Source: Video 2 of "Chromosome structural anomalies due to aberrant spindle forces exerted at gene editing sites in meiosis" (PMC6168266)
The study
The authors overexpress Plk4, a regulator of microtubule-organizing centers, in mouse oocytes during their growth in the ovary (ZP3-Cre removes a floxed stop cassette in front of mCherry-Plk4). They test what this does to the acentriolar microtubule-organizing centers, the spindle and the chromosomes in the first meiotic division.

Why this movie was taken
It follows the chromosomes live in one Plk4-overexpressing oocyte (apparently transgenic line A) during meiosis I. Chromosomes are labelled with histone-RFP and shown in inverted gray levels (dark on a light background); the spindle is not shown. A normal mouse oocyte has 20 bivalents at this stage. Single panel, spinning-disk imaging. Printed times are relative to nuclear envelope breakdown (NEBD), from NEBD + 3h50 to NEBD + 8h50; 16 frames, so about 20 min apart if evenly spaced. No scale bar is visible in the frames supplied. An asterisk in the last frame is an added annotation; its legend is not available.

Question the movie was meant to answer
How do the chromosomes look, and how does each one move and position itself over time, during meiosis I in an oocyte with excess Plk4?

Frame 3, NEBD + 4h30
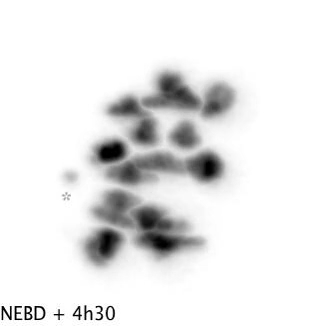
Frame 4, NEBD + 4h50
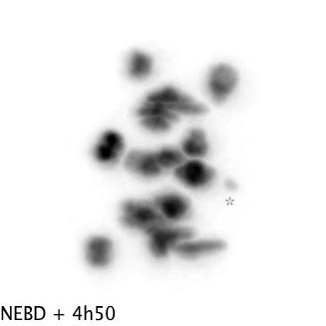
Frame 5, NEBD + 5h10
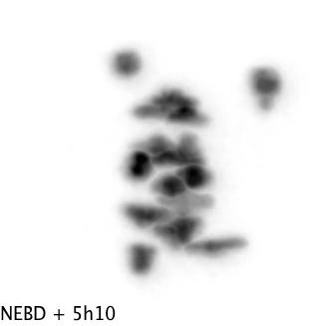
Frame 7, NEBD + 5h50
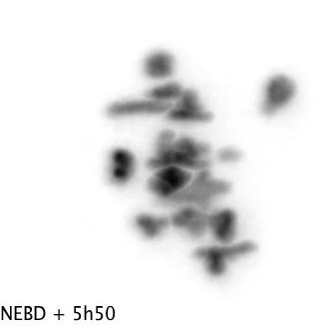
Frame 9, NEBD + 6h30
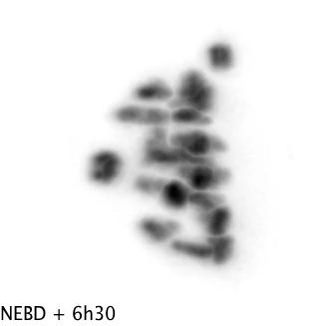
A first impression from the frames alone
The fragment keeps to one mid-band lane, often just poleward of the two dense flank bivalents. Seen: the body is marked in eight frames (3, 4, 6, 8, 10, 14, 15, 16), on sides L, R, L, R, R, R, L, R. It always lies near mid-band level and never near either end of the band. Left sightings lie beside or beyond the two-lobed bivalent. Most right sightings lie beside or beyond a dense bivalent, including the later mid-band outlier. Known: a fragment with a kinetochore can be pulled poleward, while an acentric one depends on chromokinesins, flux or lateral transport. Inference: a randomly diffusing piece should appear at any level, so the lane suggests transport along the central spindle, perhaps by a small centric fragment whose kinetochores switch poles. A thin tether to a dense bivalent could explain one side, but not easily both.

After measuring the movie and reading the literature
Broken chromosome piece shuttles along one mid-plate track
In one mouse egg cell with excess Plk4, a small chromosome piece was seen on one side or the other of the chromosome plate in seven clear frames, always at a similar height, which suits a piece pulled by a single pair of kinetochores and is no tighter than the height-keeping of neighbouring chromosomes.

Two tests that would settle the mechanism cannot be run: the film has no microtubule or centromere label, and its 20-minute steps do not prove that each sighting is the same body. A third, whether the fragment follows a particular bivalent, was run and gave no support.

What is seen is simple. In one oocyte a small body stands on a flank of the chromosome plate in seven firm frames, left in two and right in five; an eighth marked sighting is a faint spot that a detector misses. Brightness fits one object.

Its height is 0.49 to 0.62 of the plate length in image coordinates, tighter than random heights would give (SD 0.054). The strength of this depends on how the plate is aligned. With per-frame axes the SD doubles to 0.11 (P 0.004-0.010). With fixed axes it runs from 0.041 to 0.149, and at the worst angle it no longer differs from other chromatin on the flanks (P 0.086). Leaving out any single sighting does not remove the effect in image coordinates. So a loose lane is likely, a narrow one unproven.

A lane would not need a special route. The two dense bivalents hold their heights at least as tightly; the top outlier is similar. Nor is mid-height typical of such pieces: in three of four fixed line A oocytes the small piece is near or beyond a plate end, and Video 4 gives 0.54 or 0.71 by axis.

The neighbour claim is half right. A dense bivalent lies within about 40 px in five of seven sightings, but in frame 8 there is none. The 24 px axial offset in three late frames looks striking, yet pairing the fragment with the bivalent from other frames gives similar distances.

The likely cause, a small centric fragment with one kinetochore pair switching poles, is the authors' own reading. They describe the back-and-forth movement, one Mad2-positive kinetochore pair, CREST on line A pieces and chromosome 9 FISH, with the insertion site in Fig. S3. Acentric line B pieces leave the spindle.

Similar movement is known: univalents oscillate between poles in mouse oocytes, and achiasmate homologues share one spindle arc in Drosophila oocytes. What remains new is a height measurement in one cell. Persistence was not testable in the four other movies opened, none of which is a time-lapse.

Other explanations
1) Special central-spindle or bridging-fibre transport, about 4%. For: mid-level in 7 of 7. Against: 2 of 3 comparators at least as tight; 3 of 4 fixed examples off mid-level; a kinetochore suffices. Untested: no microtubule label. 
2) Tether to, or tracking of, a dense bivalent, about 5%. For: 24 px axial offset in 3 of 3 late right sightings. Against: same-frame pairing is no closer than shuffled pairing (only six permutations, so weak); alone in frame 8; appears on both flanks; no thread seen in the stretched display, though a fine thread could be missed. 
3) Two small bodies, one per flank, about 8%. For: identity is lost between 20-min frames. Against: similar brightness, never two at once. Not excluded. 
4) Random diffusion of an acentric piece, about 2%. Against: Mad2 and CREST; level spread, except that at +15 degrees the flank-chromatin test is not significant. 
5) Annotation and projection alone, about 1%: levels are seen only where the body leaves the plate, and depth is unseen. This contributes but does not explain the crossing.

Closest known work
Nearest: PMC6168266 (source; opened): same body, same crossing, same mono-orientation explanation. Left as new: only the measured height-keeping and the neighbour distances, in one oocyte. 
PMC4507009 (opened): mouse oocytes; separated univalents in aged and Sycp3-knockout oocytes oscillate independently between poles, 3-min intervals. Same motion and cell type; whole univalents, and the passages read measure along the spindle axis, not height across it. 
PMC2615114 (opened): Drosophila oocytes; separated achiasmate homologues lie on the same arc of the spindle, and live imaging shows oscillation with heterochromatic threads. Nearest precedent for keeping to one arc; different organism, and homologue-linked. 
PMC5665484 (opened for 'fragment' only, no match): DNA damage and the checkpoint; no help. 
PMC8061696 (abstract only): centromere oscillation in fission yeast meiosis I. PMC4728446 (abstract only): bridging fibres in HeLa/PtK1.

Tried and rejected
Plate axis from the largest connected component failed in frames 1, 2 and 4; replaced by all chromatin minus outliers. Lane tightness as special to the fragment: rejected, 2 of 3 comparators at least as tight. Axis choice: a fixed axis at +15 degrees brings the flank-chromatin P to 0.086. A generally central lane in line A: not supported, 3 of 4 examples in Fig. 4C off mid-level. Coupling to the right dense bivalent: same-frame pairing no better than shuffled. Visible tether: none seen, limited sensitivity. Frame 15 and the unmarked frames: no secure detection.

